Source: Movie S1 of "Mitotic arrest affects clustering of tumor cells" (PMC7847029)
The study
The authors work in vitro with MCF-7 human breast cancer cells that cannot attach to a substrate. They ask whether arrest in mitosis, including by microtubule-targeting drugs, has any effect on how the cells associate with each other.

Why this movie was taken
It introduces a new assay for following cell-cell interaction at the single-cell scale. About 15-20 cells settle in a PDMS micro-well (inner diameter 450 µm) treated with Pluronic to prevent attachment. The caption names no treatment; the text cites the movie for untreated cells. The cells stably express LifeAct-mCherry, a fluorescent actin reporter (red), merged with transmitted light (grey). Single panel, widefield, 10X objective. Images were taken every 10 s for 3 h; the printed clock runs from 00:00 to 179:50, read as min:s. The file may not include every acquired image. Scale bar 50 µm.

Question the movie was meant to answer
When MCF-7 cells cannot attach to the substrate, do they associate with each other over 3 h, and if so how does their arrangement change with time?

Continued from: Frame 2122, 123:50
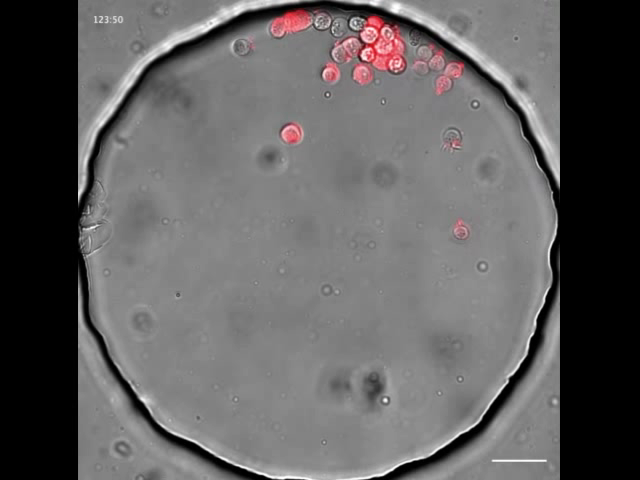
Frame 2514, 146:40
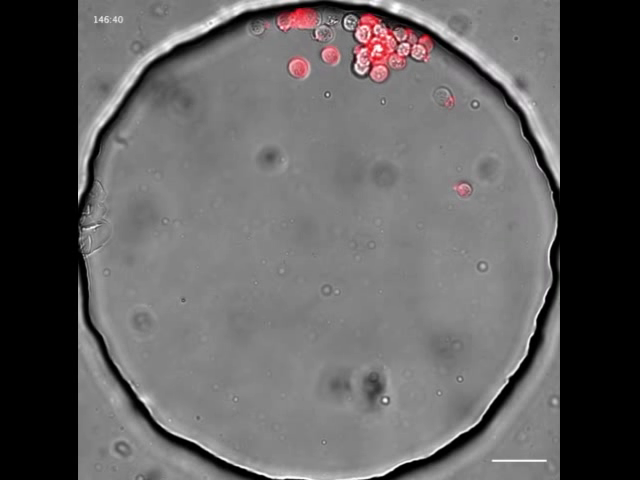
Aggregation tightens as cells on both flanks move inward onto one island whose core hardly shifts. The five-cell wall group travels about 30 µm, partly sideways, and meets the island by about 135:00. On the opposite flank, the pair swings from nearly horizontal near 129:40 to upright by 141:30 and shifts about 15 µm inward. Together they shrink from roughly 120 to 70 µm across.

Much of this could still be passive. The five cells approach at about 1.4 µm/min, much as a lone cell (about 1–1.8 µm/min) and a ragged, probably dead body (about 1.2 µm/min) slid along the same stretch of wall earlier. Sliding along the curved wall can therefore account for their convergence without contraction. The pair's turn while in contact with the island is a better candidate for pulling by cadherin contacts under actomyosin tension, though it too could be tumbling. The five cells bunch tightly around 138:50, then reopen, with focus changes suggesting tumbling or stacking, so flattened junctions remain unproven.

The loose couple separates: its larger cell stays on the island, while the smaller extends a LifeAct-positive projection toward the island around 131:00, withdraws it and remains single. The big isolated cell drifts about 60 µm, again outpacing smaller ones (about 37 µm), without joining.

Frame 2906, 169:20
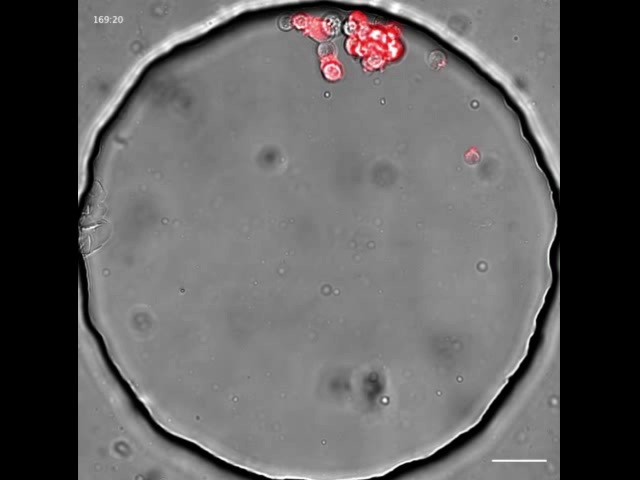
The island pulls or tumbles into one rounded, lobed cluster, the clearest compaction so far. It narrows from about 72 to 54 µm and its projected area falls by roughly a quarter, fastest between about 150 and 156 min. The flank joined by the five-cell group then retracts at about 2–3 µm/min, faster than cells or debris had slid along this wall earlier. Cadherin contacts spreading under actomyosin tension are therefore a plausible cause. The retracting cells also go out of focus, so some are probably climbing onto others, and piling up would shrink the outline too. The bunching lasts this time, unlike the reversal after 138:50. Cell boundaries become hard to separate and LifeAct looks intense, but stacking could produce both.

The neighbouring wall group begins to move after staying almost in place since about 90 min. Its outer LifeAct-positive cell shifts about 16 µm toward the island, and the inner end of the bright mass swings away from the wall, against the drift, so contacts with adjoining cells may be moving it. A weakly labelled single drifts onto its outer end by about 162:00. Beside it, the big isolated cell and its smaller neighbour join a weakly labelled cell, forming a chain by 158:10. The chain then shortens from about 28 to 19 µm between end centres, through contraction or tilting.

Two singles drift about 35 µm and stay alone. One keeps its LifeAct-rich projections mostly trailing, the other's change sides repeatedly; neither captures a neighbour.

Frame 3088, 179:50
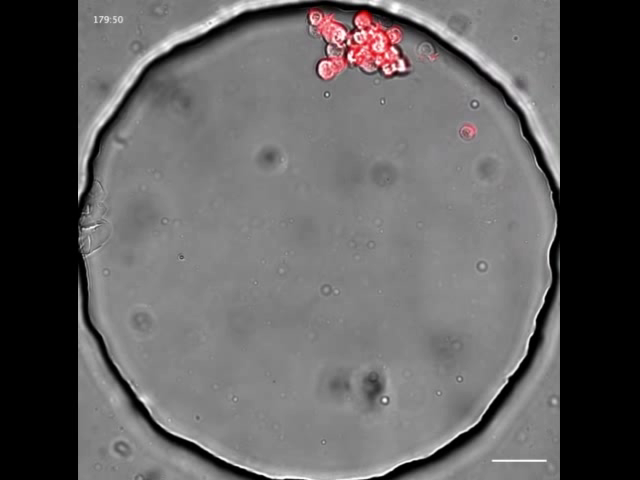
Aggregation ends with the wall group drawing up to the island, making one nearly continuous multicellular mass. The wall group shortens from about 59 to 36 µm as its outer cells move about 13–18 µm toward the island, while the lone cells drift along without joining. One lone cell drifts even farther (about 23 µm), so speed alone does not separate pulling from carriage. Contraction across cadherin contacts may contribute, but tilting and overlap could also shorten the group.

The main island does not tighten further. It stays about 54–56 µm across, and after about 177 min its smooth outline becomes irregular as individual cells stand out at its edges. Its compaction is therefore still pliable, with cells rearranging or tumbling. In the short chain, the big cell's smaller LifeAct-positive partner reappears beside it by 178:30, facing the island, so the earlier shortening was probably largely tilting.

Two cells remain single. The farther one largely withdraws its projections; the other nears the island with projections facing away. Over 3 h, unattached MCF-7 cells have gone from scattered singles and pairs to a crowded aggregate, helped strongly by drift to the wall.

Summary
MCF-7 cells denied substrate attachment still associated, because carriage delivered them to one another and most contacts, once made, lasted. At 00:00 they were mostly scattered, rounded singles with a few pairs. Flow or sliding moved them across the well at unequal speeds, and two new contacts formed near 19:00 and 22:00, the first after a LifeAct-positive projection spanned the gap. Pairs turned as units, suggesting mechanical coupling, probably through E-cadherin, on which MCF-7 spheroids depend in other work (PMC3996324). Two pairs met near 49:40 and folded into a two-by-two cluster by 56:20. One cell divided around 61–62 min without leaving its partner. Between about 85 and 97 min, the cluster, singles and small wall groups coalesced beneath the wall, which stopped drifting cells and concentrated encounters. The island then narrowed, and between about 150 and 156 min it rounded up more lastingly, through contraction, stacking or both. It stayed pliable, its outline becoming irregular after about 177 min. By 179:50 nearly all LifeAct-positive cells formed one almost continuous mass; two remained single.

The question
Yes, the cells associate: they go from singles and pairs (00:00), through added pairs (19:10, 43:20) and a two-by-two cluster (56:20, 78:00), to a crowded wall aggregate (100:40–179:50). The movie answers this clearly for this well. It answers only partly how the arrangement changes. Joining and the folding of the four-cell chain are visible, but later narrowing could combine compaction, tumbling and stacking, since boundaries overlap in widefield images. It does not establish the cause: drift and the wall confound active attraction, and neither cadherin nor force was measured. A probably dead body slid along the wall toward the island much as the cells did, and in companion movies one CK666-treated and one latrunculin A-treated cell drifted at least as fast as an untreated one, so gathering by carriage needs no active actin. Persistent contacts and pairs turning together support adhesion, whereas several close cells failed to join.

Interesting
1. Larger cells drifted faster, catching up with neighbours: many small singles moved at about 2 µm/min, larger singles at about 3 and the two-by-two cluster at over 4. Size could therefore set encounter rates and bias any comparison with large, mitotically arrested cells. I am fairly sure of the trend but unsure whether flow or gravity drives it. Track inert beads of several sizes in level and deliberately tilted wells.

2. A suspended cell divided within a pair, and its daughters and old partner stayed together at least to 100:40. Contacts may survive mitotic rounding and cytokinesis. Division is very likely, but this is one event, and passive proximity could contribute. Image labelled chromosomes and E-cadherin through more divisions, then gently shear the groups.

3. Most LifeAct-positive projections caught nothing, but some came just before contact: clearly near 17:00 and 70:20, and plausibly near 85:00. Other contacts, such as those near 22:00 and 49:40, formed without a visible projection. Carriage may bring cells close while protrusions complete some contacts. Projections were almost absent from the companion CK666- and latrunculin A-treated cells, so they are probably Arp2/3-dependent protrusions more than simple blebs, though each is one cell. Confidence is moderate, because thin tethers would be missed at 10X. Use high-resolution membrane and actin imaging, inhibiting myosin II or Arp2/3 separately and scoring contact formation per encounter at matched drift.

